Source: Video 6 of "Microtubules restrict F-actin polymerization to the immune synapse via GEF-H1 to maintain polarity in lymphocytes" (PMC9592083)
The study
The authors pair single mouse B cells with antigen-coated oil droplets in microfluidic traps, film the immune synapse (the contact between cell and antigen) in 3D, and test what actin and microtubules do in it.

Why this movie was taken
It is part of the microtubule-disruption experiments. IIA1.6 cells (a mouse B lymphoma line) express F-tractin-tdTomato, which labels F-actin; contrast appears inverted, so darker means more signal. Left panel: DMSO (control). Right panel: nocodazole 5 µM, which depolymerises microtubules. Cells were pretreated for 1 h and the drug kept in. The blue outline is the droplet, coated with F(ab')2 anti-mouse IgG as antigen. Spinning disk confocal stacks (21 planes, 0.7 µm apart) were taken every 30 s; whether the movie shows a projection is not stated. The cell arrives at the second frame, set as time 0; the printed clock ends at 30:00. The scale bar is probably 5 µm, as in the related figure.

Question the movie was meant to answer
Do F-actin distribution and cell shape over time after droplet contact depend on intact microtubules, and if so, how?

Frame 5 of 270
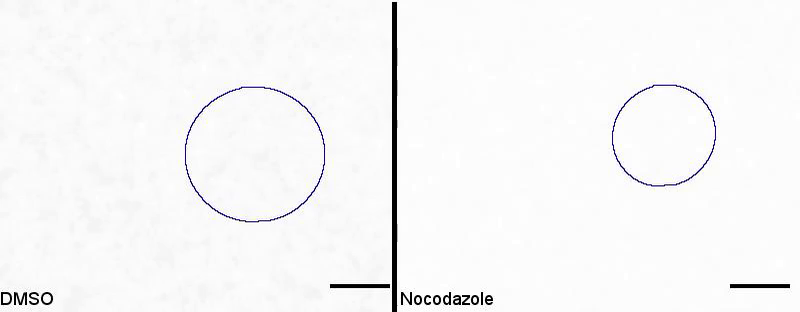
The system is a B cell about to meet antigen on a surface it cannot swallow: an oil droplet coated with F(ab')2 anti-mouse IgG, which binds the IgG B cell receptor of IIA1.6 cells. In other B cell work, receptor crosslinking triggers kinase signalling and Arp2/3-driven branching of actin, so the cell spreads over the antigen (PMC10705906). F-actin then tends to gather at the rim of the contact and thin at its centre (PMC7890359), while the centrosome and its microtubules turn toward the synapse. Microtubules can also restrain the cortex: in T cells, nocodazole activates RhoA and causes ROCK-dependent blebbing, probably in part by freeing the RhoA activator GEF-H1 (PMC2808253). Nocodazole therefore tests whether intact microtubules are needed to keep F-actin at the synapse and the rest of the cortex quiet.

For now neither synapse exists. Both droplets sit alone, with no F-tractin signal against them or nearby, so no labelled cell has arrived and this is the pre-contact baseline. The drug-treated cell will come with its microtubules already disrupted by the 1 h pretreatment, so early differences could reflect its prior state as well as its response to antigen. The control droplet is also larger, about 11.7 versus 8.7 µm, giving the two cells different curvatures to spread on.

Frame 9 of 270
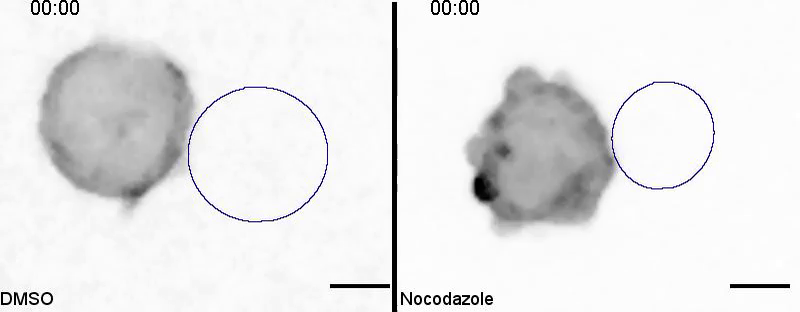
Both B cells have just reached their droplets, and they already differ before a synapse has formed. The control cell is nearly round, with a thin, fairly even F-actin cortex and one small F-actin-rich tuft on its underside, away from the contact. The nocodazole cell is lumpy: rounded protrusions with weaker F-tractin signal than the patchy cortex bulge from its surface, mostly away from the droplet, and a dense F-actin patch sits on its far side. These look like blebs, where pressure from a contracting cortex pushes out membrane with little actin beneath it.

Neither cell shows strong F-actin recruitment at its narrow contact, and at most 30 s have passed since arrival. The irregular shape therefore probably reflects the 1 h pretreatment, consistent with GEF-H1 release and RhoA-driven contractility, though neither is measured here. Shape at arrival is weak evidence on its own: in a companion movie, a DMSO-treated cell overexpressing wild-type RhoA is also lumpy when it first appears, so stress from loading into the trap, or poor health of this one cell, could contribute.

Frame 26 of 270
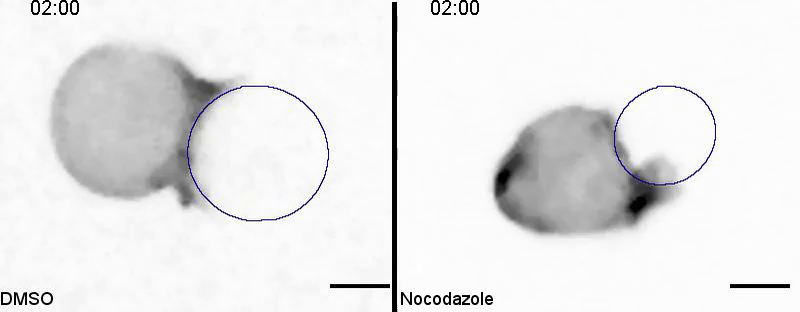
Both B cells have responded to antigen by building F-actin at the synapse, so in this pair recruitment does not require intact microtubules; confining it there may. In the control, F-actin packs across the contact by 00:30, then clears from its centre and gathers in two protrusions gripping the droplet edges by 01:30. This fits Arp2/3-driven spreading downstream of the receptor. Meanwhile the rest of its cortex dims and stays smooth and round, and the tuft on its underside, briefly a thin filament at 00:30, disappears.

The nocodazole cell also recruits F-actin at 00:30 and then concentrates it at the contact edges, but dense patches persist on its far side, giving it two competing actin poles. Between 00:30 and 01:00 its body slides about 2 µm and flattens into a wedge, its outline shrinking by about a fifth, so it has contracted or turned as it engages. Its contact is less stable: a thin upper extension at 01:30 is gone by 02:00, when a dense patch and a paler bulge mark the lower edge. A large bulge at 00:30 vanished within 30 s, supporting blebbing, and its active spreading weakens the poor-health explanation. Excess RhoA-driven contractility probably sustains the rear patches.

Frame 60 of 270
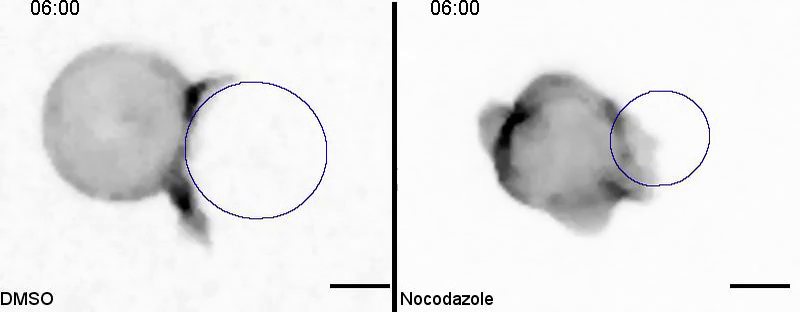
The control B cell now holds a stable polarised state, while the microtubule-depleted cell keeps breaking symmetry in new places. In the control, F-actin stays at the synapse edges and the rest of the cortex remains dim and round. The edge protrusions lengthen and shorten within about a minute, and by 06:00 the lower one points away from the droplet, so they probe as well as grip. This is local actin turnover within a fixed domain.

In the nocodazole cell, dense F-actin outside the synapse shifts from upper rear (04:00) to underside (04:30) and back (05:00), correcting my picture of a fixed second pole. At 04:30 and 06:00 it lies at the base of a pale bulge, as expected if membrane detaches from contracting cortex. Excess RhoA activity probably drives this; the sampling cannot separate travelling patches from disassembly and regrowth. Contact-edge F-actin persists, and a faint extension overlaps the droplet from 02:30, a thin sheet or another bleb.

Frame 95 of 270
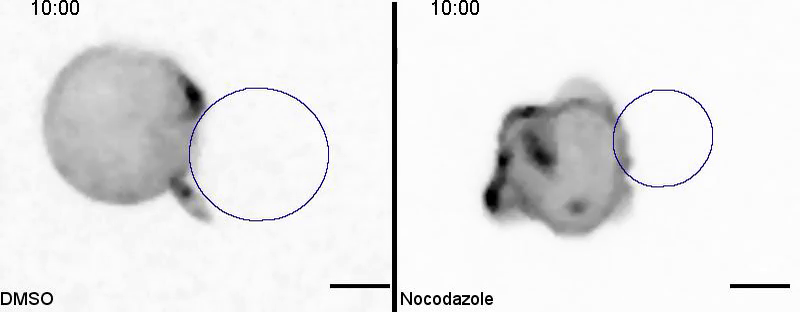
The nocodazole cell falls into a repeated cycle of inflation and contraction at its rear, while the control keeps rebuilding actin at its synapse. In the treated cell, a pale lower-rear bulge extends at 06:30, 07:30, 08:30 and 09:30; at each time point between, the rear is generally shorter and rich in F-actin, as a band (07:00), a filled lobe (08:00) or a tapered tip (09:00, 10:00). F-tractin signal at the rear tip changes almost twofold every 30 s, so one round takes about 1 min, although a faster cycle could look the same at this sampling. F-actin at the bulge's neck at 08:30 and 09:30 fits blebs rebuilding their cortex before retracting, as in other blebbing cells (PMC4632591). A new pale bleb rises near the droplet by 10:00.

The extension overlapping the droplet withdraws by 07:30. Contact F-actin thins then and almost vanishes at 08:30, but a thin band lines the contact again at 09:30, so engagement has become intermittent; the rear cortex may be competing for actin or its regulators. Excess RhoA activity remains the likely driver.

In the control, F-actin refills the contact at 07:00 and 09:00 and has cleared from the centre again by 10:00, so clearance is dynamic. The lower protrusion retracts by 07:30 and later regrows, yet the remaining cortex stays dim and round.

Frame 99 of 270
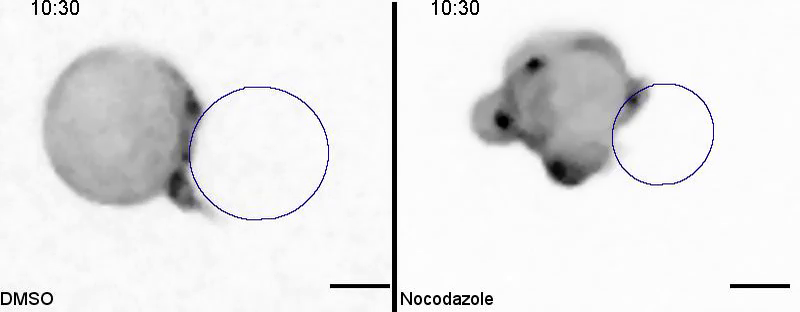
The nocodazole cell remodels almost its whole cortex within one 30 s step, and it also moves: its body shifts about 5 µm along the droplet, which barely moves. Uneven cortical contraction probably drives this, though flow in the trap could also push a weakly anchored cell. The pale bleb of 10:00 is no longer distinct, and the surface there is now broadly rounded with moderate F-actin along part of it. The F-actin-rich rear tip has given way to a rounded, paler bulge with a dense focus near its base, the inflation half of the rear cycle, and a dense cap marks an underside lobe. Rolling could have carried old patches there, so new assembly is not certain.

This cell still engages antigen: a short extension with an F-actin focus now overlaps the droplet's upper edge.

In the control, F-actin again spans the contact as a thin band, while the upper patch dims and the lower protrusion shortens and thickens. Turnover stays confined to the synapse.

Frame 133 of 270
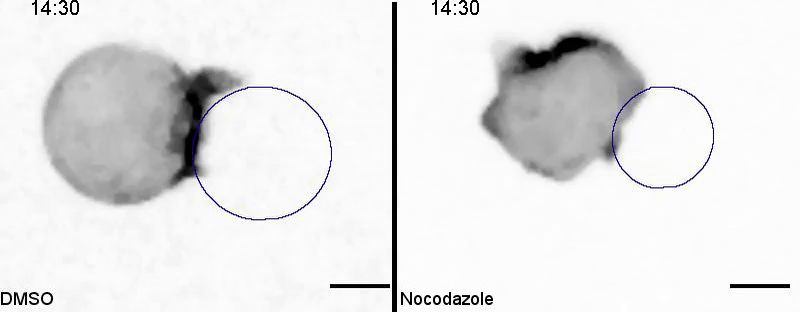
The microtubule-depleted cell repeats its rear cycle of bleb and contraction, while the control cycles F-actin within its synapse. In the nocodazole cell, the rear bears a pale bleb at 11:30, 12:30 and 13:30, and at 12:00, 13:00 and 14:00 it is drawn in or denser, ending as a rear lobe packed with F-actin; the round of about 1 min therefore persists. As it repeats, a dense band forms on the upper rear by 11:00, breaks into patches, and recurs between two pale blebs at 12:30 and at the base of one at 13:30. By 14:30 it lines the surface with little bleb left, as if membrane and cortex had rejoined. An F-actin arc inside a paler underside margin at 13:30 resembles old cortex left behind as membrane lifts off. Blebs can also form beside antigen (lower contact edge, 13:00), while contact F-actin stays sparse. This favours cortex-wide excess contractility, probably RhoA-driven; the recurring rear cycle qualifies my view that symmetry breaks only in new places.

In the control, the dominant protrusion is at the upper edge at 11:30 and the lower at 13:00, before dense F-actin fills the contact at 14:30. The edges probably share a limited actin-nucleating pool, though the rest of the cortex stays quiet.

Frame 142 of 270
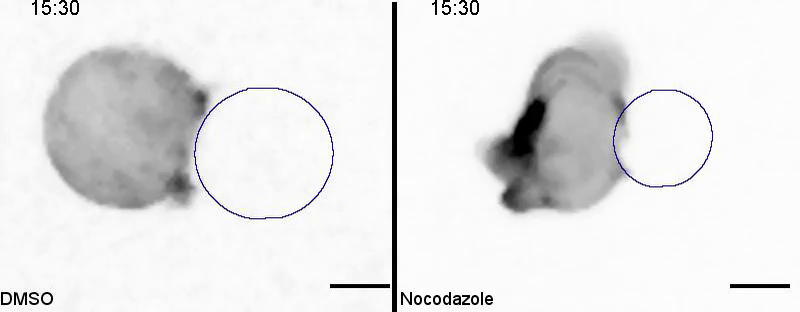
The microtubule-depleted cell turns its rear cortex over from bleb to contractile band within a minute, while the control empties F-actin from its synapse centre again. By 15:00 the nocodazole cell has pushed out two rear lobes; the larger has F-actin at its tip and a dense patch at its base, suggesting a bleb rebuilding cortex. By 15:30 it has shrunk to F-actin-rich stubs beside a dense bar about 5 µm long, and a large bulge has risen on the upper side. The cell's centre has also dropped about 2.4 µm along the droplet, so contraction at the rear probably drives cytoplasm into that bulge, but part of it may be surface left behind as the body moves. The faint nested F-actin arcs inside it could be successive cortices left behind by stepwise detachment, as in other blebbing cells, or overlapping blebs. Only weak F-actin marks its contact.

The control's dense band is mostly gone by 15:00, leaving edge foci that dim by 15:30. A pale protrusion lasts one time point at its lower edge, possibly a bleb or a thin sheet, so bleb-like behaviour may not be exclusive to nocodazole.

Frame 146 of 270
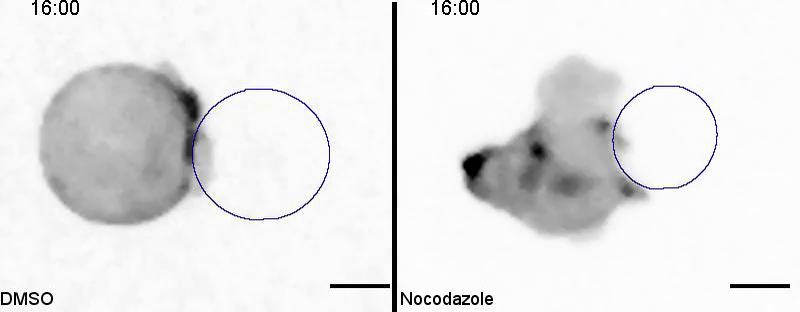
The microtubule-depleted cell has dismantled its rear contractile band within one 30 s step and constricted elsewhere. The 5 µm F-actin bar gives way to a small focus and diffuse patches, while a dense cap now tips a tapered rear. The bar may have contracted into this cap, or disassembled while new actin formed. The upper bulge is now a pale lobe about 7 µm wide on a narrower neck, and its nested arcs are gone, as expected if old cortex left beneath lifted membrane breaks down (PMC12699424). Little F-actin lines the lobe, so it has probably not yet rebuilt a contractile cortex. Its body has moved another 2.3 µm along the droplet, nearly undoing the shift of 10:30. Discrete foci mark both contact edges, so antigen still recruits some actin.

The control loses its lower-edge focus and builds dense F-actin along the upper half of the contact, consistent with edges sharing a nucleating pool. Pale extensions flank this actin, one overlapping the droplet; their place at the synapse favours thin spreading sheets over blebs, though not decisively. The cell slides about 1.5 µm along the droplet but stays round.

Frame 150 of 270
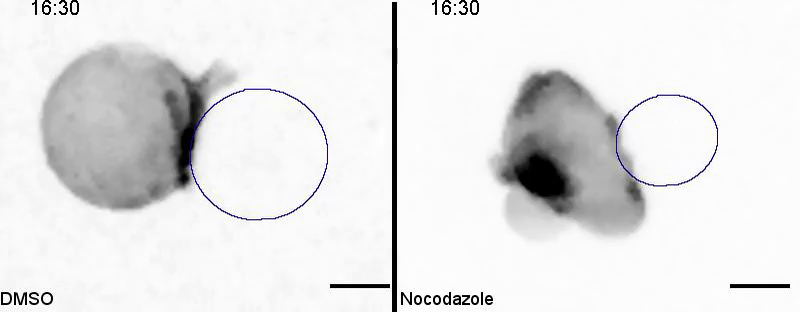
The microtubule-depleted cell draws in its tapered rear and rebuilds cortex over its upper lobe, so one bleb is re-covered as another inflates. The rear shortens by about 2.5 µm, and its dense cap is replaced by an F-actin mass about 4-5 µm long, probably formed as contraction gathers the cap and nearby patches, though new assembly could add to it. A pale bleb now lies directly below this mass, as expected if local contraction pushes cytoplasm through weakly attached cortex. The upper lobe has lost its narrow neck and carries F-actin patches around its tip, supporting my reading that at 16:00 it had not yet rebuilt its cortex. Antigen still holds only small contact-edge foci.

The control does the opposite: F-actin now spans most of its contact as a dense band, and a thin protrusion about 3 µm long rises from the upper edge. The sheet overlapping the droplet is gone. This cell also slides back about 1.4 µm, undoing its shift of 30 s earlier, yet stays round, so movement alone need not cause deformation.

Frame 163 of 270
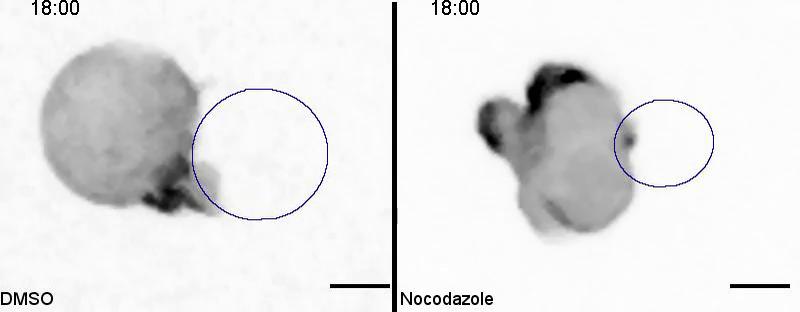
The microtubule-depleted cell swings its contractile cortex from one side of its body to another. By 17:00 a pale bleb about 4 µm wide bulges from the rear with dense F-actin at its neck, as expected if local contraction squeezes cytoplasm outward. By 17:30 that bleb is gone, dense F-actin lies on the underside and the upper lobe is smooth and pale, so the cortex I saw rebuilding there at 16:30 did not last. At 18:00 the pattern reverses: F-actin caps the upper rear and a rear lobe while the underside rounds out. In other work, nocodazole sets a chicken B cell line contracting vigorously, and contractions of this kind in other cells need RhoA and ROCK (PMC2705188); rolling could contribute here. Contact foci vanish at 17:00, but a small one overlaps the droplet again by 18:00.

The control shifts F-actin from its whole contact to the lower edge by 17:30, beside a pale sheet or bleb over the droplet. This actin then loosens into a ragged patch reaching just beyond the contact, but the rest of the cell stays round and dim.

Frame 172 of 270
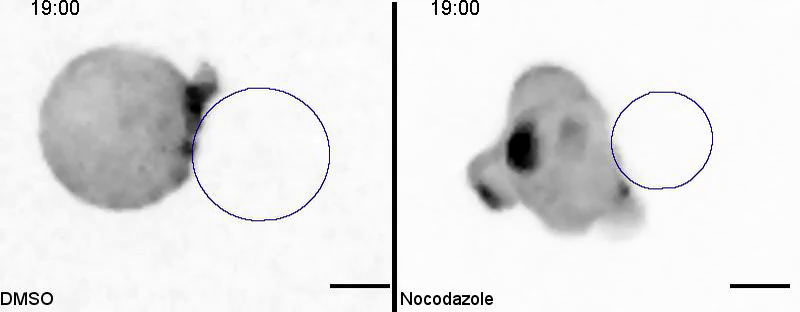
The microtubule-depleted cell breaks up its F-actin cap and gathers F-actin again elsewhere, with blebs following the contractile sites. At 18:30 the upper-rear cap is gone and a pale bleb about 5 µm wide bulges near its former site, with two dense foci near its base, F-actin patches along the rear and another pale bleb at the lower rear. By 19:00 one F-actin mass about 4 µm long dominates beside the rear lobe. Myosin-driven coalescence of the foci is likely, but disassembly plus new assembly would look similar. A broad upper lobe now has a faint F-actin rim, consistent with early cortex rebuilding. The lobe overlapping the droplet has withdrawn, and a pale bleb sits at the lower contact edge beside a small focus, so antigen does not hold the main actin pool.

The control also relocates F-actin, but within its synapse: lower edge, then both edges at 18:30 with a 4 µm upper protrusion, then the upper contact as that protrusion shortens. This supports competition between edges for a shared pool.

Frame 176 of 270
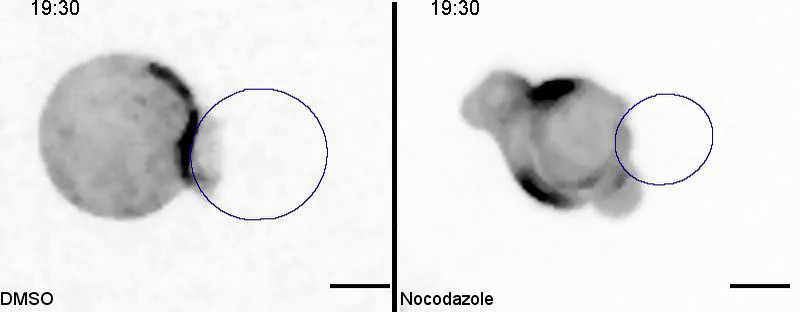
The microtubule-depleted cell now contracts at two opposed sites, redistributing cytoplasm among its lobes. Its single F-actin mass gives way to a dense cap at the neck of an upper-rear lobe and a band about 4 µm long on the underside. The broad upper lobe is gone, so its faint F-actin rim may have marked early retraction. The rear lobe has lost its dense tip. Clockwise rolling could have carried mass and lobe upward together, but the bleb at the lower contact edge stayed put and rounded up, so remodelling probably contributes. Fainter F-actin arcs surround a pale domain, perhaps old cortex beneath a bleb, or cortex around the nucleus. Only weak F-actin marks the contact.

The control retracts its upper protrusion and spreads F-actin across the contact and about 5 µm up the adjoining cortex, correcting my claim that its turnover stays confined to the synapse. A cortical actin wave or the protrusion folding back could explain this; the cell stays round, and a pale sheet overlaps the droplet.

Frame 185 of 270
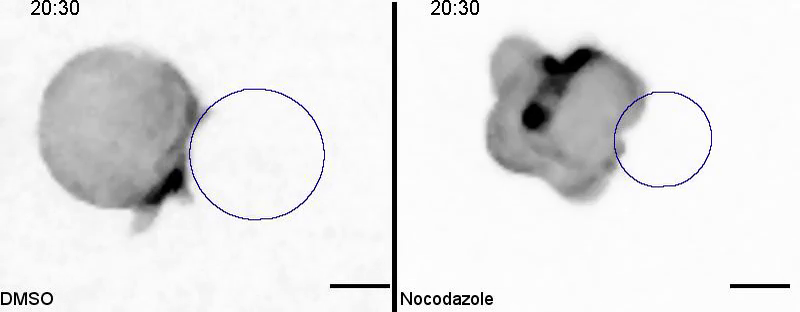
The microtubule-depleted cell swings contraction from its underside and rear to its upper side within a minute. By 20:00 its upper-rear cap is gone and a pale bleb about 5 µm wide swells beside that site, while dense F-actin covers the underside and tips the rear. By 20:30 those patches are gone, and dense F-actin fills a notch between two upper lobes, with a fainter strip running about 5 µm across the body to a round focus. This resembles a contractile furrow, probably RhoA- and myosin-driven, pinching the cell into lobes; rolling could have repositioned older patches. The arcs around the pale domain are gone by 20:00, favouring transient cortex over a nuclear boundary. Weak extensions still touch the droplet.

The control loses its F-actin extension up the cortex by 20:00, so that excursion was brief. Dense F-actin returns to the lower synapse edge, where a protrusion points away from the droplet by 20:30 as the sheet over the droplet withdraws. Its body stays round.

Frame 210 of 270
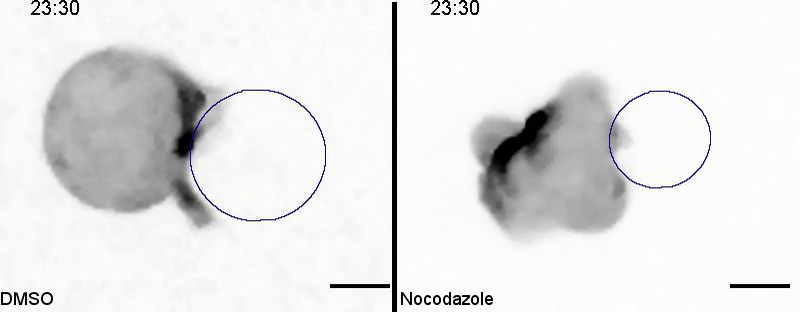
The microtubule-depleted cell keeps moving contraction around its cortex, forcing out one lobe after another. By 21:00 a broad rear lobe extends, with a dense F-actin focus in the cleft where it joins the body and a cap on its far surface; by 21:30 it has drawn in. At 22:30 a dense bar borders a pale rear bleb, while an F-actin arc separates the body from another bleb near the droplet, the best sign here of membrane lifting off its cortex. Both blebs are gone by 23:00, when dense bands line the upper side; a bar about 6 µm long then marks the base of a new rear bleb. Excess RhoA-driven myosin activity remains likely, with rolling possible. Contact F-actin stays sparse.

The control also forms a bleb-like bulge at 21:30, with an F-actin arc at its base, strengthening the case that blebbing is not exclusive to nocodazole. It stays at the synapse edge and is gone by 22:30. Two protrusions grip the droplet at 23:00, before F-actin refills the upper contact.

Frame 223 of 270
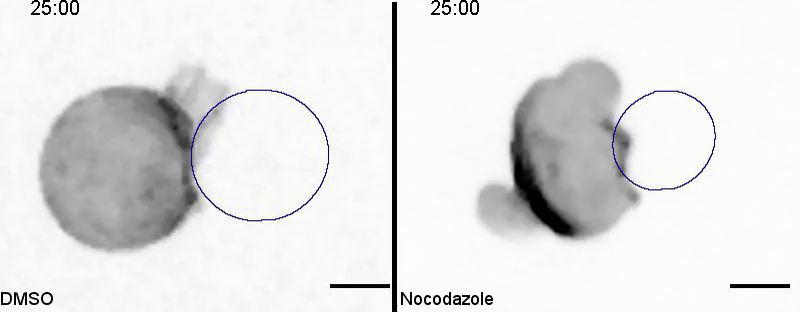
The microtubule-depleted cell gathers its rear contractile F-actin into one site, then rebuilds it as a long band, pushing out blebs as it goes. By 24:00 the bar is gone and a dense F-actin focus about 3.5 µm wide sits in a cleft on the underside, beside a rear lobe. By 24:30 dense F-actin marks the neck and tip of a rear lobe instead, and a pale bleb swells near the droplet with a faint arc at its base. By 25:00 an F-actin band about 11 µm long lines the rear, with another pale bleb beyond it, probably from RhoA-driven contraction. Rolling may have moved some patches. Contact foci, absent at 24:00, return and multiply by 25:00, so antigen recruitment continues but remains weaker.

The control moves F-actin from lower to upper synapse edge, then extends a pale, sheet-like protrusion there. Between 24:30 and 25:00 its body shifts about 3.4 µm along the droplet, and F-actin again spreads onto adjoining cortex. It stays round, strengthening the view that movement alone does not cause lobing.

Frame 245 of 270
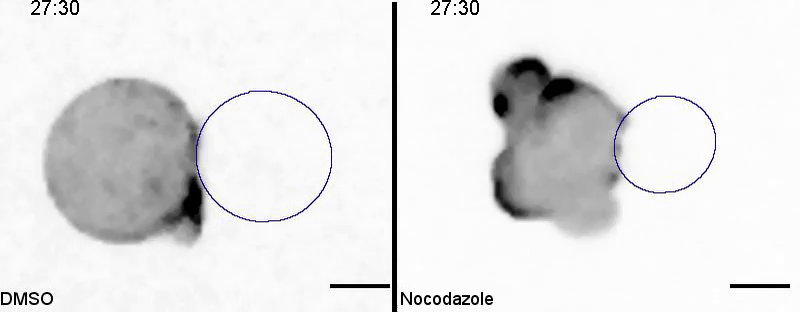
The microtubule-depleted cell breaks its long rear F-actin band into compact contractile foci, then divides its body into lobes. By 25:30 the band has become a dense bar about 5 µm long plus weaker patches, with pale blebs at the rear and underside. By 26:00 a round focus about 2.5 µm wide lies within the cell outline, probably on cortex facing toward or away from the viewer. At 27:00 F-actin sits near a cleft between lower lobes while a broad upper lobe is pale; 30 s later an upper-rear lobe has a dense cap and neck. Myosin-driven coalescence, then cortex rebuilding on the lobe, would explain this, though rolling could bring other cortex into view. Contact F-actin remains sparse.

The control switches F-actin to its lower synapse edge at 25:30, behind a pale sheet over the droplet. Both edges are dense around a cleared centre at 26:30, when the upper patch also runs on along the adjoining cortex, then the lower dominates again. Simultaneous enrichment means edge competition cannot be strictly winner-takes-all. Its body drifts about 1.6 µm back along the droplet by 27:30 and stays round.

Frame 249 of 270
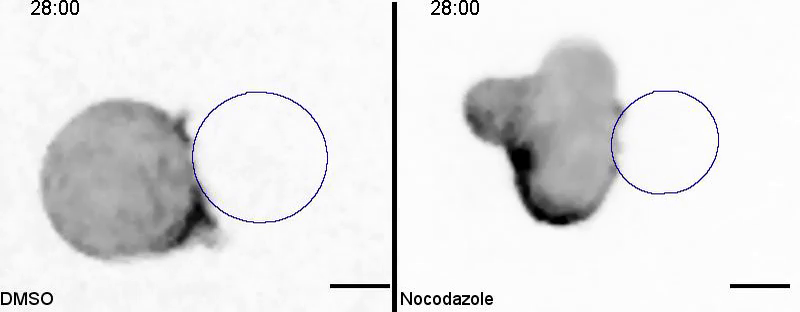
The microtubule-depleted cell shifts contraction from its upper rear to its lower rear and underside, and its cytoplasm moves the opposite way. The rear band already present at 27:30 strengthens and extends about 9 µm, from the neck of the rear lobe around the underside, while the pale lobe at the lower contact edge is gone. A pale bleb about 6 µm wide now bulges from the upper side, near where dense F-actin had marked the lobe neck. Contraction below probably drives cytoplasm through cortex weakened by local actin disassembly. The rear lobe keeps only faint patches; rolling could move the lobe and band together, but would not alone explain the lost cap and neck F-actin. Contact foci stay weak.

The control moves about 1.7 µm along its droplet, reversing its recent drift, without lobing. Its lower-edge F-actin loosens and spreads about 4 µm along adjoining cortex behind a pale protrusion, while a small F-actin protrusion reappears at the upper edge. The centre stays cleared, so both edges are again active together.

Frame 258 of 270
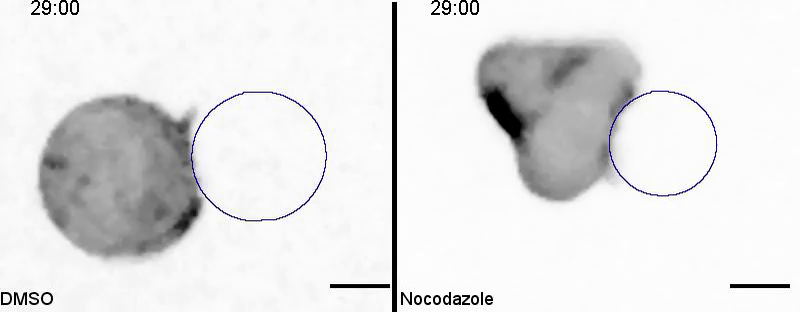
The microtubule-depleted cell relocates its contractile F-actin twice within a minute, reshaping its lobes each time. By 28:30 the underside band is gone, a dense cap about 4 µm long covers the upper rear, and a pale bleb about 6 µm wide bulges from the lower rear, reversing the 28:00 arrangement. No single in-plane rotation readily moves both band and lobe this way, which favours disassembly and reassembly, though rolling out of plane remains possible. By 29:00 a dense bar about 5 µm long fills the rear flank between an upper-rear lobe and a pale lower lobe, as if local contraction, probably RhoA- and myosin-driven, pinches the body there. A focus at the lower contact edge lasts one time point; weaker F-actin then marks the contact.

The control concentrates F-actin into a wedge-shaped lower-edge protrusion at 28:30, then withdraws it, leaving a small focus. Weak patches now dot its cortex, including one opposite the synapse, so that cortex is not always quiet, but the cell stays round.

